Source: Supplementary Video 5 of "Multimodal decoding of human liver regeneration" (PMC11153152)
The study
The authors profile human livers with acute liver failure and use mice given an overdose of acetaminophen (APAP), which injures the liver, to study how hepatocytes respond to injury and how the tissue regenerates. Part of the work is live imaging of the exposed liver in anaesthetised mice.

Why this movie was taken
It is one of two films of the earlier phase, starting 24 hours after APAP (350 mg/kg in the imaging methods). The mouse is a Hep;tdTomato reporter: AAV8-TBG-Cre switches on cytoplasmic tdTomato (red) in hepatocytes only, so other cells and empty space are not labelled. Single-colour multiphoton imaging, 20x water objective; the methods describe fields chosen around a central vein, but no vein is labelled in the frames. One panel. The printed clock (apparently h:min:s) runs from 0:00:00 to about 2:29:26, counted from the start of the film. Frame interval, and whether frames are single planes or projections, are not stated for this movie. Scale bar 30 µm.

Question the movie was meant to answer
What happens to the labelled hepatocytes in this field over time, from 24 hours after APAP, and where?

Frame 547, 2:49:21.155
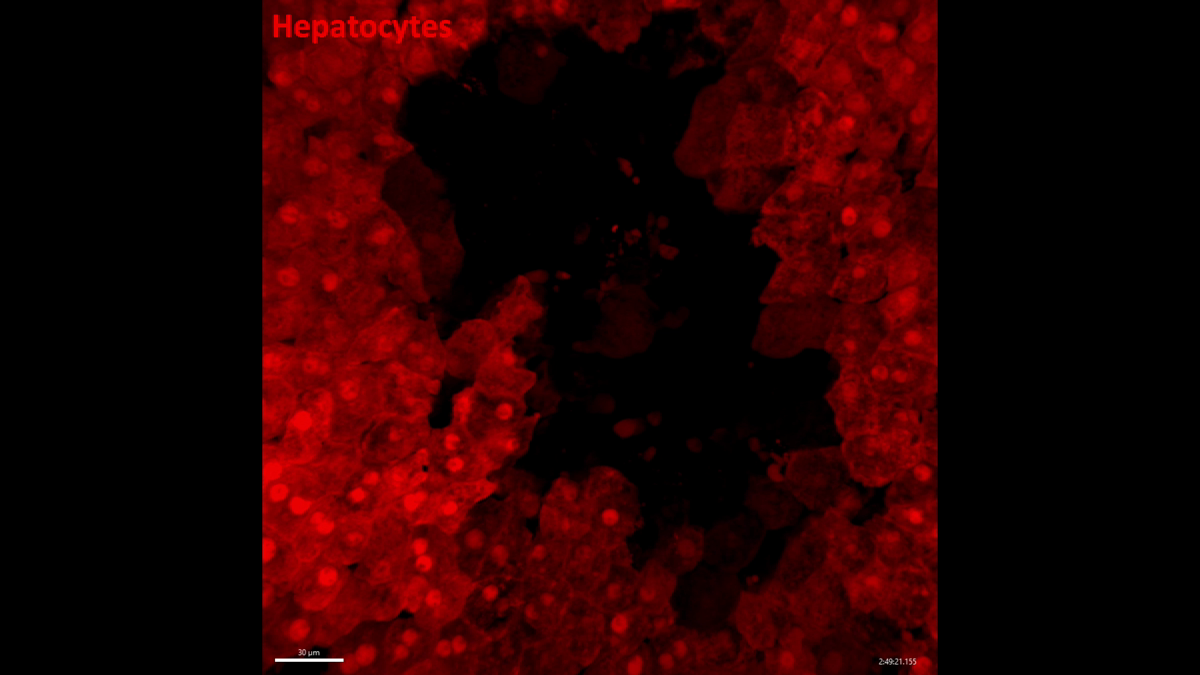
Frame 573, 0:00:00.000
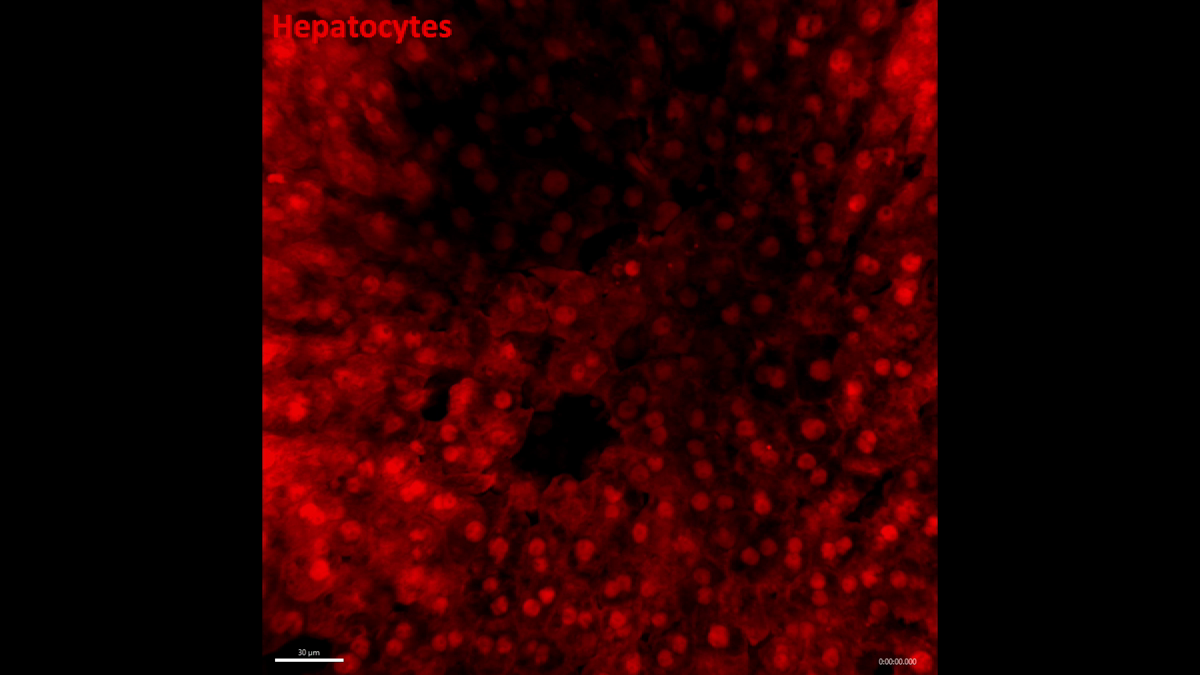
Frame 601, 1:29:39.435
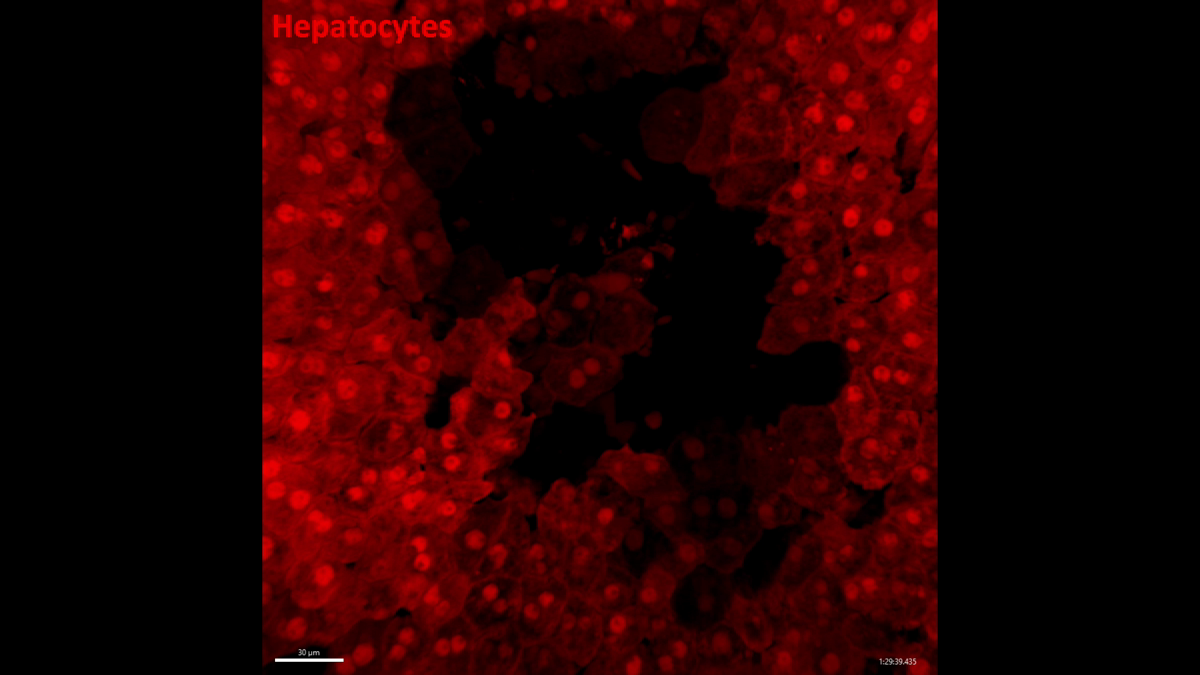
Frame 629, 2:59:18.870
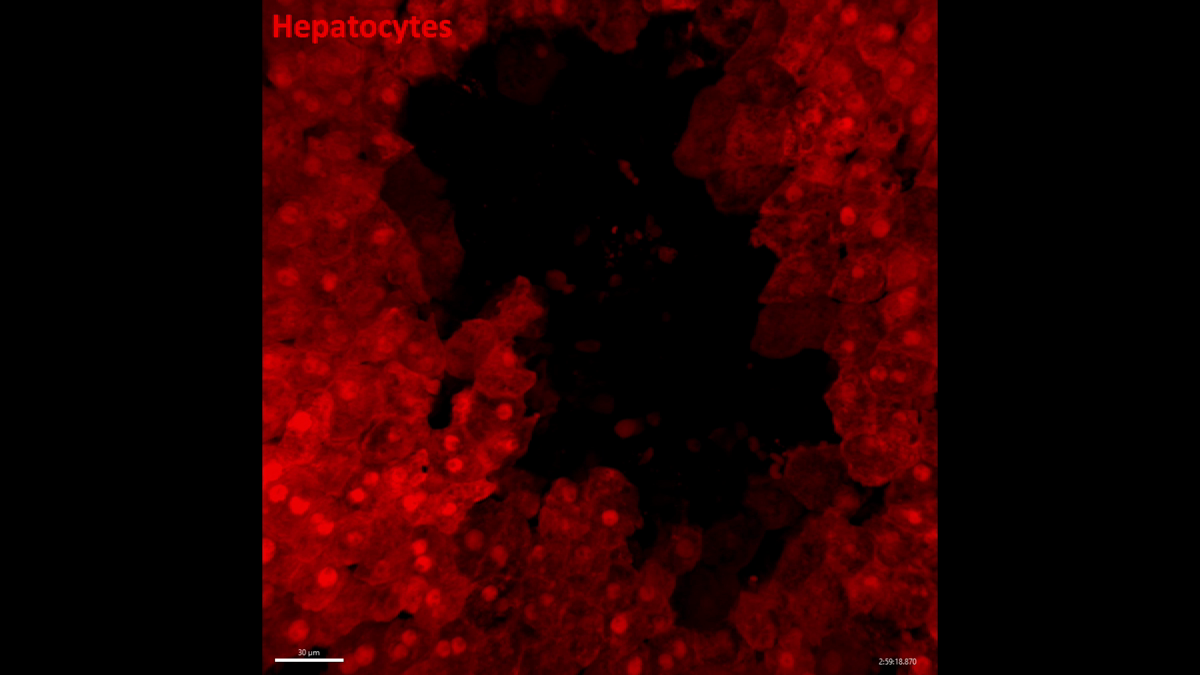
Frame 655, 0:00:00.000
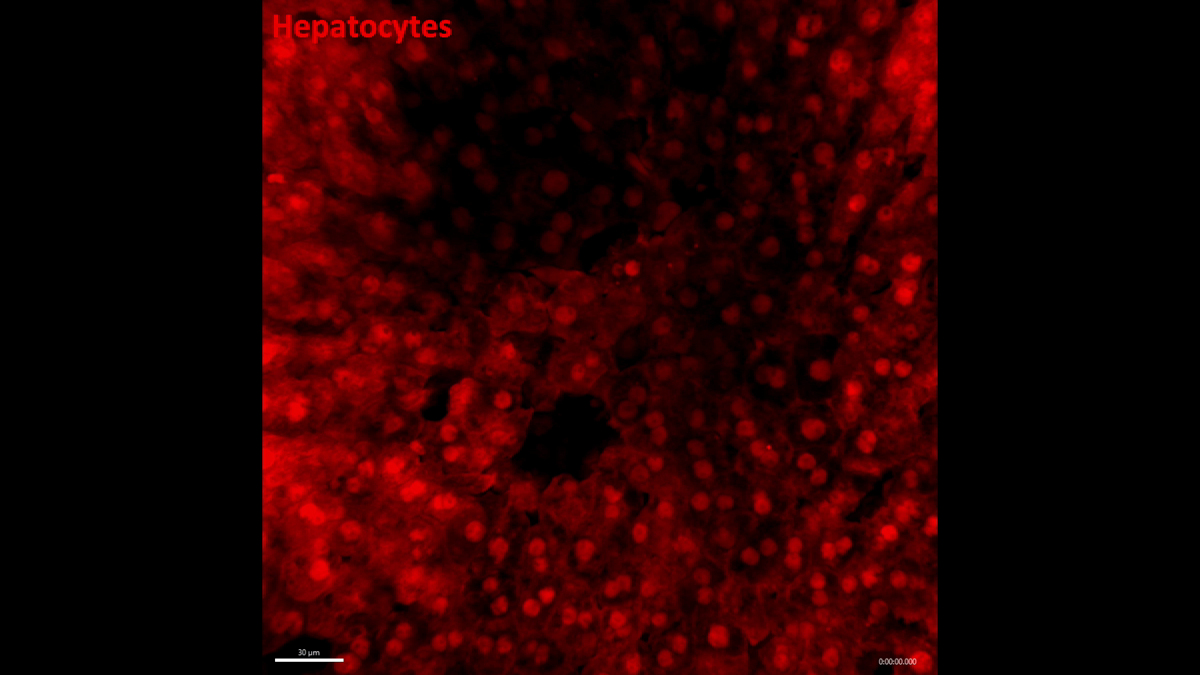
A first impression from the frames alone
A labelled strand withdraws when its anchor cell dies, then a brighter rod re-extends, bends and rounds up. Seen: a faint strand spans the gap at 1:30. It is a stub by 2:00, after the hepatocyte it reached is lost at 1:40 to 1:50. A brighter hooked rod is present at 2:29, and a compact oval at 2:49 keeps its signal to 4:19, while a round body beside it hardly moves. Inference: elastic recoil of a hepatocyte process can explain the withdrawal. It does not easily explain the later brightening and re-extension. A phagocyte that took up tdTomato, or a sealed motile hepatocyte fragment, fits better. Only hepatocytes should be labelled, so a shape-changing labelled body inside the wound is not explained by the background.

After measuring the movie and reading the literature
Red body retraces a vanished strand's bent path
In one place in one film of a paracetamol-injured mouse liver, a faint red strand between dying liver cells disappears and a brighter red body then appears along the same bent path and becomes a lasting oval; what the body is, and what moved it, cannot be told from this film.

When hepatocytes die after acetaminophen overdose their red label vanishes and a dark wound is left. The first reader saw a strand withdraw in that wound and a brighter rod extend, bend and round up. This rests on one event in one field, and no test available here can say what the body is or what moved it.

The images are as described. A dim L-shaped strand about 4.5 um wide lies between an island hepatocyte and a brighter one below at 80-110 min. The lower cell is almost gone by 110 min while the strand is whole; by 120 min the strand is gone. A bright knob, rod and hook follow at 130, 139 and 149 min, then an oval that lasts to 259 min. Up to the hook the field is steady and a nearby body changes smoothly, so focus and drift did not make these steps. The last one is less safe: between 149 and 159 min the whole field changes abruptly, and Video 4 jumps at the same clock step. Rounding-up may be partly a depth effect.

What holds best is where the body lies. The rod and hook fall 98-100% inside the vanished strand's footprint, more than chance placement at all 18 threshold settings tried, though these are one event re-measured and the overlap drops to 71-92% at the strictest strand setting. The bend therefore probably belongs to a gap between dead cells. That the gap is a sinusoid is untested: no vessel is labelled and early frames show no dark channel. A faint stub coexists with the bright body, so strand and rod need not be one object.

Path reuse was not confirmed elsewhere. In Video 4, probably the same session, two rods change shape, but their overlap with earlier signal was significant in only some comparisons, and brightening of one is confounded by field changes. Videos 6 and 7 were only sampled by eye.

A phagocyte loaded with tdTomato is my leading guess, a sealed hepatocyte fragment close behind. Recoil could explain only the withdrawal, and death of the anchor cell as its cause is untested.

The paper cites this film only for necrosis in real time; the intravital figures (Fig. 3, Extended Data Fig. 8) and others opened do not show this. The nearest paper I opened, PMC11696981, already images leukocytes with debris in necrotic APAP liver and debris-carrying neutrophils crawling after a burn. What is left as new is one reporter-positive body on a reused path.

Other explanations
1. Sealed hepatocyte bleb or fragment pushed or squeezed through the gap (about 0.35). For: only hepatocytes make the reporter; the lost lower hepatocyte was bright (component including it up to 129); a hooked bleb sits on a neighbouring island cell. Against: that bleb is gone with its cell at 179 min, this oval lasts to 259 min. 2. Separate objects entering and leaving the imaged volume, including a depth contribution to the hook-to-oval step (0.2). For: simultaneous jump at 149-159 min in both 24 h films. Against: strand loss, knob, rod and hook come before it, with a steady field. 3. One object that retracts and re-extends (a mode, about 0.2, overlapping either identity). For: strand sum 19-26k is near oval sum 20-24k, though projected 8-bit values are not mass. Against: faint stub coexists with bright body. 4. Elastic recoil after anchor death: could explain only the withdrawal; the strand is whole when the anchor is nearly gone, and cause is untested with one event. 5. Focus or drift producing the whole sequence: <0.05 for 110-149 min.

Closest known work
Nearest: PMC11696981 (opened). After APAP, 12% of CD11b+ cells deep in necrotic areas contained DNA debris; after focal burn, neutrophils carrying pHrodo-labelled debris crawled from border to necrotic core. Same: debris-loaded cells moving in necrotic liver. Different: marker-identified leukocytes, DNA or surface dye; crawling with debris was filmed in the burn model, not APAP. Left as new here: one event in which a hepatocyte-reporter-positive body retakes a vanished strand's bent footprint. PMC6962235 (passages opened): review of necrotic debris clearance. PMC2410252 (opened): APAP damages sinusoidal lining, red cells enter the space of Disse; no hepatocyte bodies. PMC11040347 (passages opened): APAP immune imaging; not shown in passages read.

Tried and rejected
Loop or splice artefact: rejected. Focus or drift as the cause of the 110-149 min changes: rejected; for 149-159 min NOT rejected. Threshold choice as the cause of path overlap: rejected, 18 of 18 settings. Came out against my reading: path reuse did not hold reliably for the 2 Video 4 bodies; Video 4 body A's brightening (mean 52 to 76, area 76 to 362 px) straddles the field jump and uneven brightness drift in the reference areas (right +14%, left -10% from 139 to 259 min; bottom 69 to 88 at the jump), so I no longer count it as evidence of uptake; no dark channel in early frames. Undecided: intensity conservation as proof of one object. Searches for motile hepatocyte fragments, blebs and tdTomato-bearing macrophages gave no direct match.

